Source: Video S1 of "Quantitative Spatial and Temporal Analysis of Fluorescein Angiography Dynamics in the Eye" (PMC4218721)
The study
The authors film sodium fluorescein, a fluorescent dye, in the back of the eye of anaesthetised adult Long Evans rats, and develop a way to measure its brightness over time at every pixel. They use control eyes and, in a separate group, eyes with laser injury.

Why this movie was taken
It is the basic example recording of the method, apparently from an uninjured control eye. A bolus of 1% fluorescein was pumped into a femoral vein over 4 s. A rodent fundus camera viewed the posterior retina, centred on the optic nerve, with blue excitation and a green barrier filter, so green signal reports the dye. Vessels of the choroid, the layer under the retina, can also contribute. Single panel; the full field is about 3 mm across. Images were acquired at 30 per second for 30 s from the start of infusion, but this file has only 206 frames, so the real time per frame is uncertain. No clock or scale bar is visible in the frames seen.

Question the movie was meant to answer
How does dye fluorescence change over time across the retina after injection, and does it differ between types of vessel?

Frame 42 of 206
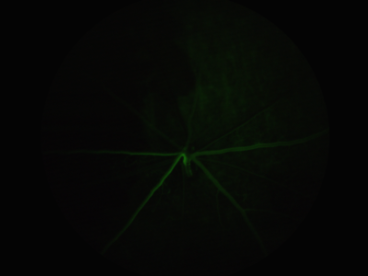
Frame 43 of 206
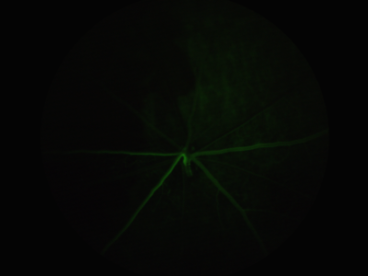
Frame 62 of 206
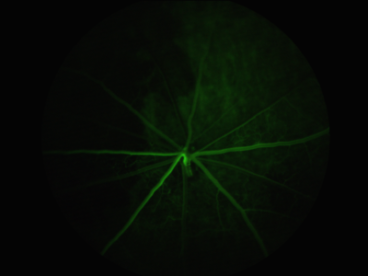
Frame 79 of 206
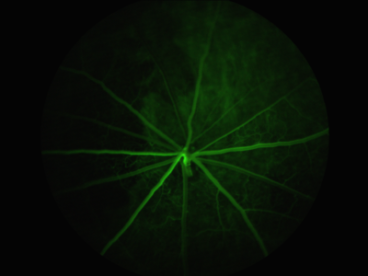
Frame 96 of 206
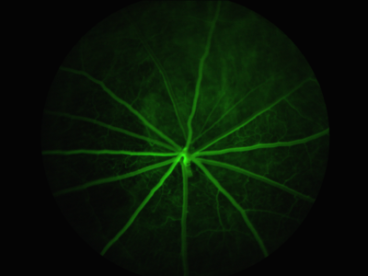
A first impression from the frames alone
The background contrast reverses: the early bright sector becomes the dimmer one and the late dark sector the brighter one. Frames: at 36-65 the glow is strong on one side of a sharp border and nearly absent on the other. By 96-118 the two sides even out, and by about 148-176 the formerly dark side close to the disc holds more diffuse and granular signal than the early side. The notes describe the border softening but not this reversal. Knowledge: a fixed melanin mask scales brightness but cannot swap the order of two regions. Inference: two beds may receive the same bolus out of phase, such as separate ciliary territories. Alternatively, fast choroidal flow may dominate one side, while late retinal capillaries dominate the other, masked side. A slow illumination shift is the main rival.

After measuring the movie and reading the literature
Half the eye's background lights up late
In one rat eye, dye reaches the background on one side of a sharp border about a second later than on the other, so above the optic disc the side that was dark at first ends up the brighter one.

This is one eye, one injection, one movie. What could not be tested comes first: the layer that emits the late glow, its repeat on a second injection, and the artery behind it.

The reader's observation holds, with a narrower extent. Early on, the background glows right of a jagged border by the optic disc and is nearly dark on the left. Later the left side above the disc is the brighter. With sides fixed by geometry, 72 of 74 left tiles peak after all 65 right tiles. All 74 are dimmer early, but only 49 become brighter late: 47 of 61 above the disc, 2 of 13 at or below it. The lag is a whole-side feature; the reversal is mainly an upper one. It is not vessel glare, because it strengthens away from vessels and in the darkest pixels between capillaries.

The cause is timing. Right background peaks near frame 94, left near 130. A delayed bolus is dimmer on the way up and brighter on the way down, so the reversal follows from the lag. Matching Fig 1C by eye suggests about one second for the half-rise lag. A fixed pigment mask cannot move a peak, and a lighting shift would have changed the artery ratio far more than it did.

The layer is inferred. For the choroid: timing steps inside single spaces between retinal vessels, late background beside an early retinal artery, and a lobed edge. Against a choroid-only reading: a pure delay fits poorly, two arteries above the disc are late themselves, left timing lies close to that of a nearby vein, and the lag is smaller beside the artery at 226 degrees. Early vein silhouettes, which I had used as support, appear clearly in only one of six veins. I give 0.70 to choroidal territories out of phase with retinal signal on top, and 0.20 to a mainly retinal left side.

The paper prints the asymmetry in Fig 1C without remark, cites Hayreh's watershed zones for delayed choroidal signal in another eye, and shows a similar half-field split in one of seven laser eyes. Its Fig 3 control eye lacks one, so normal variation and low perfusion pressure both remain possible.

Sector-wise choroidal delay is known; the nearest paper opened is on blocked arteries in cats. What is left as new is a measured, partly reversing example in a presumed uninjured rat. Its practical lesson is that this method's 'capillary' class can mix timings about a second apart. A repeat injection with the camera realigned, plus indocyanine green, would settle it.

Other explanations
1. Choroid visible on the right, and on the left mainly late retinal capillaries over a hidden choroid: 0.20. For: late arteries at 82 and 140 degrees; a delayed local artery alone fits moderately (RMS 0.023-0.046); left timing near that of a vein. Against: timing steps inside single spaces between vessels; late background beside early artery 176; the reversal strengthens far from vessels. Not excluded without depth information.
2. Slow illumination or alignment shift: 0.03. Artery ratio 176/9 degrees stays at 0.84-1.04 over frames 100-200 while background L3/R3 moves from 0.50 to 1.25; a sharp timing border is not expected. Against this exclusion: vein ratios do change (V106/V31 from 0.71 to 1.25), as expected from their different filling times, so only the arteries are a good control.
3. Fixed pigment mask with equal timing: 0.01. Pigment may still set amplitude, for example below the disc where the reversal fails (2 of 13 tiles).
4. Glare from wide late veins: 0.04; opposed by the distance test.
5. Leakage or staining: 0.02; the left signal falls after about frame 135.
Within the leading explanation, normal anatomy cannot be told from low perfusion pressure or pressure from the camera on the eye.

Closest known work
Nearest: PMC5449384 (passages opened). Cat fat embolism: choroidal segments with discrete, nearly fixed boundaries fill late (9-15 s) after posterior ciliary artery blockage. Same: sharp sector boundary, late filling. Differs: blocked artery, cat, longer delay; no brightness reversal in the passages read.
Also opened in part: PMC3556421, slow filling of the nasal choroidal half in a patient with artery disease. PMC8843832, human watershed zones and patchy filling as transient early darkness, one gone after 2 s. PMC6226146, geographic filling delay in central serous disease, often staying dark. PMC8329180, monkey choriocapillaris filling by small lobules. PMC13487285, human choroidal arteries vary between eyes. PMC5643486, same group and method; passages read say pigment blocks most choroidal light and mention no sector delay.
Left as new: a measured lag of about 1 s with raw reversal above the disc, in one presumed uninjured rat eye. No rat account was found in seven searches of the open literature; older choroid papers are mostly outside it.

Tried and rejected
Illumination shift, drift, dark-level change, repeated frames and saturation: not the cause. Vessel glare: opposed. Pure delay of one curve: poor fit. Early vein silhouettes as evidence of choroidal glow: clear in only 1 of 6 veins, dropped as general support. Capillary high-pass contrast as a timing marker: gave meaningless peaks in several sectors, not used. Earlier tile comparison grouped by half-rise was circular; replaced by geometric sides. The 'crossing frame 2' in the outer ring of a check is a near-zero division and was ignored.

